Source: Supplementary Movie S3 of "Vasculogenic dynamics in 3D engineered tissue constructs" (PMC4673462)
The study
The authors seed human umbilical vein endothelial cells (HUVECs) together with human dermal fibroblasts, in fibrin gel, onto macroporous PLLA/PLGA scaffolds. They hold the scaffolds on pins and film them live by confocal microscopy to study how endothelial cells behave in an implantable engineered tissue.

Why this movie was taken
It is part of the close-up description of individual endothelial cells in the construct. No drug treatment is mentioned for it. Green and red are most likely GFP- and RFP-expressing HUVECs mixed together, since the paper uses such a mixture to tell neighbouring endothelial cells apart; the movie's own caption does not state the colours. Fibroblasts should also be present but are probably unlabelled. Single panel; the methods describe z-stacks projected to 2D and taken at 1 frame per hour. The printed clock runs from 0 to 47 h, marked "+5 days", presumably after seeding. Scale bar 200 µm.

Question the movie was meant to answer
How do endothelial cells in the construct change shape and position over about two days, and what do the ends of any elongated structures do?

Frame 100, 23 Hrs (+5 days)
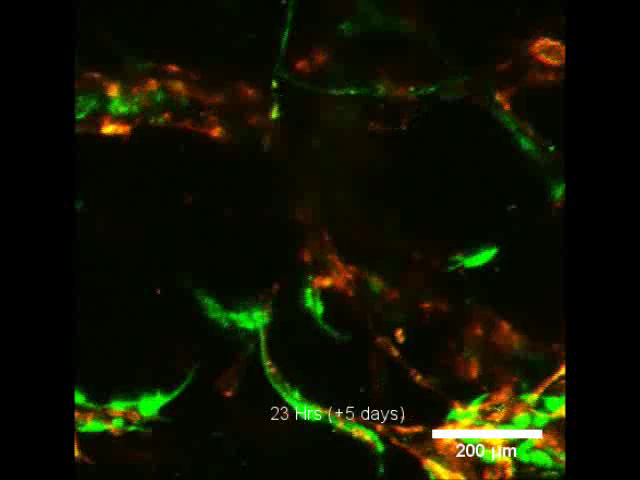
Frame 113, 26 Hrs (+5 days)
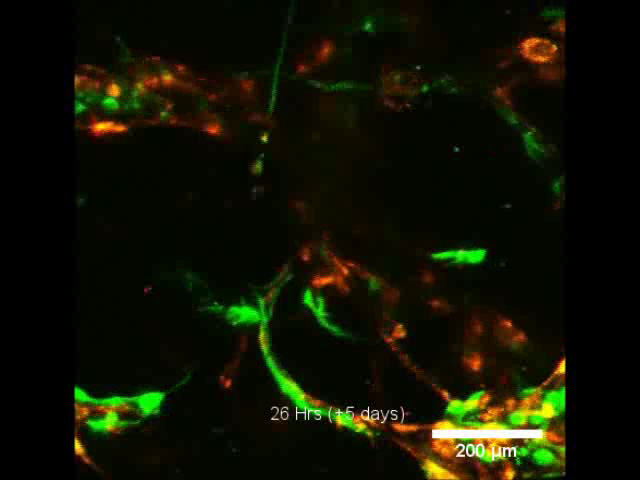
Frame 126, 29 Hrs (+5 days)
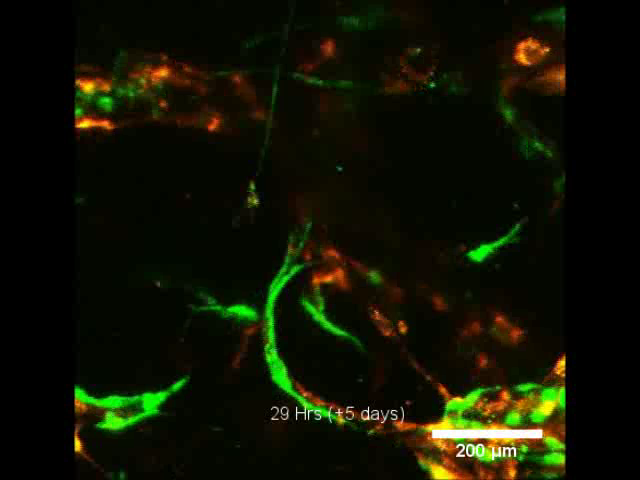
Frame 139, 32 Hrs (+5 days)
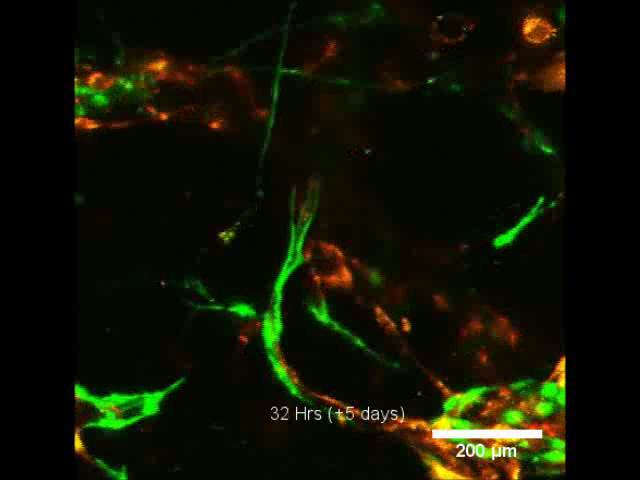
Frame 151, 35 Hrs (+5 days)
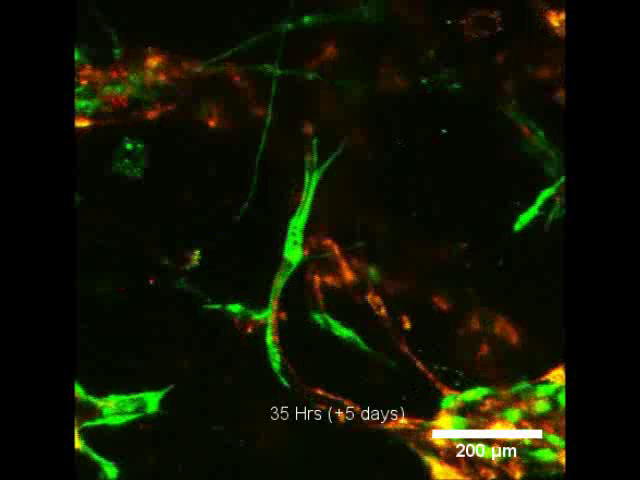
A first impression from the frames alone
A speckled dual-label cluster travels several hundred micrometres alone: possibly an unlabelled cell carrying fluorescent cargo. Seen: the small bead cluster carrying both GFP and RFP signal does not stop when it parts from the GFP thread (about 33 h). It keeps a compact, granular form, curves away across the pore and is still moving at 44 h. By eye its net path from 20 h exceeds 400 µm, at very roughly 15-20 µm per hour, with no smooth cytoplasmic outline. The notes stop following it after 35 h. Neighbouring cells do not share this motion, so it is not construct drift. Established: fibroblasts can engulf apoptotic debris, and lysosomal or lipofuscin granules fluoresce in several channels. Inference: the puncta may be cargo inside a migrating, otherwise invisible fibroblast, so debris uptake could report the fibroblasts' movement. Passive debris carried by gel flow, a dying cell, or a mixed-label endothelial fragment are alternatives.

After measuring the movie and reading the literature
A speck cluster crosses engineered tissue by itself
In one movie, one small group of specks glowing in both colour channels travelled about half a millimetre through an engineered tissue at cell-crawling speed; it may sit inside a migrating cell too dim to see, but no cell body was visible and the type of cell could not be tested.

What could not be tested comes first. These files hold no fibroblast label, transmitted light, lysosome dye or z-stacks, so neither the carrier nor the nature of the specks can be identified.

What is seen is solid but single. One cluster of specks, bright in both channels, crosses the open pore of this construct. Followed hourly for 33 h, it covers about 750 µm, 566 µm net, at a median 23.6 µm per hour, then leaves the left edge. The scaffold shifts by about 1 µm per hour. In an unseeded census of 17 lasting dual-colour tracks, three are pieces of this cluster and 12 others moved 58 µm or less. The cluster is in view by about h7-11, before the green thread appears beside it at h20-22, and it continues after that thread retracts. It therefore did not break off the thread.

The likeliest reading is granules in or on a crawling cell too dim to see. The speed lies within the range the paper plots for endothelial tip cells, and the specks string out and regroup together. Unlabelled fibroblasts should be abundant, so a fibroblast is the leading candidate, at slightly under even odds.

Several measurements hold this back. A ring of mostly red specks, which moved 249 µm in 12 h in another direction, would be a second case, but its shape passes a strict chance threshold in only 6 of 13 frames. A dual-colour speck also travels 105 µm at the trailing end of the labelled cord, so such specks can move with endothelial cells. The one other two-colour movie, S4, gave no clear repeat. No halo was found, but a very dim endothelial cell would also show none.

The cargo idea is weaker still. The cluster loses green relative to red, as swallowed GFP might, but a near-static bead cluster in S4 loses more. The cell's own autofluorescent lysosomes would also do, a documented trap in microglia.

The paper does not discuss the object; Fig. 2A crops the same movie to follow the cord, and text, captions and Figs 1, 3 and 4 do not address it. Debris uptake by fibroblasts is long known. What remains new is one incidental track and a caution: in two-colour constructs, a moving dual-colour speck cluster should not be assigned to a cell type without a third label.

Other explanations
1. Dim, dying or thin labelled endothelial cell or fragment (about 0.25, raised after). For: the cord-end speck shows dual-colour specks travelling with labelled endothelium on barely visible filaments; the GFP thread contacts the cluster for about 10 h. Against: the cluster precedes and outlasts the thread; its intensity does not steadily decline over 30 h (it dips at f116-125, when tracking was poor).
2. Passive debris carried by gel flow or matrix pull (about 0.06). Against: near-path speck about 3 µm/h and 12 of 17 tracks 58 µm or less net; the ring moves another way. Not excluded: local matrix traction; there were no beads.
3. Debris towed by the thread (about 0.02 for the whole track). It moves before and after contact.
4. Artefact of drift, repeats or colour bleed (about 0.02). Excluded for position. Chroma compression still limits speck-by-speck colour.
5. Within the dark-cell reading: engulfed debris versus own autofluorescent granules. Cannot be separated; lysosomal autofluorescence is a documented confound.

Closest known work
Nearest opened: PMC5712531 (keyword passages), a review saying fibroblasts and endothelial cells have long been known to engulf apoptotic cells. Same: the proposed uptake, and it allows an endothelial carrier too. Differs: Drosophila ovary focus, no tracking in a vascular construct.
PMC8973892 (opened, keyword passages): lysosomal autofluorescent granules in microglia, seen beside GFP, may be mistaken for engulfed material. Same: the ambiguity. Differs: cell type.
PMC4673462 (source, opened): same movie, cluster not discussed.
Abstract only, not opened: PMC4859537 (HUVEC uptake of particles), PMC12615048 (lung fibroblasts as phagocytes), PMC2711623 and PMC13668921 (fibroblasts in fibrin).
Left as new: one incidental track of a dual-colour cluster across a pore in this construct. Eight searches of titles and abstracts do not establish absence.

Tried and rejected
- Drift or flow of the whole field: rejected.
- Repeated frames as apparent motion: rejected, one image used per hour. A check's list of 28 key frames was incomplete and replaced.
- Origin from the GFP thread: rejected, the cluster comes first.
- Halo as proof of a body: none found; no positive control for a faint body was available.
- Blue channel as autofluorescence test: at compression-residue level.
- Green/red ratio as proof of lysosomal uptake: not accepted.
- S4 bead cluster as a fixed-debris control: weakened. Box centroid moved about 17 µm in 14 h, but the unseeded track of part of it moved 42 µm in 12 h, still about 3.5 µm/h.
- Ring as firm replication: downgraded to probable by the null test.

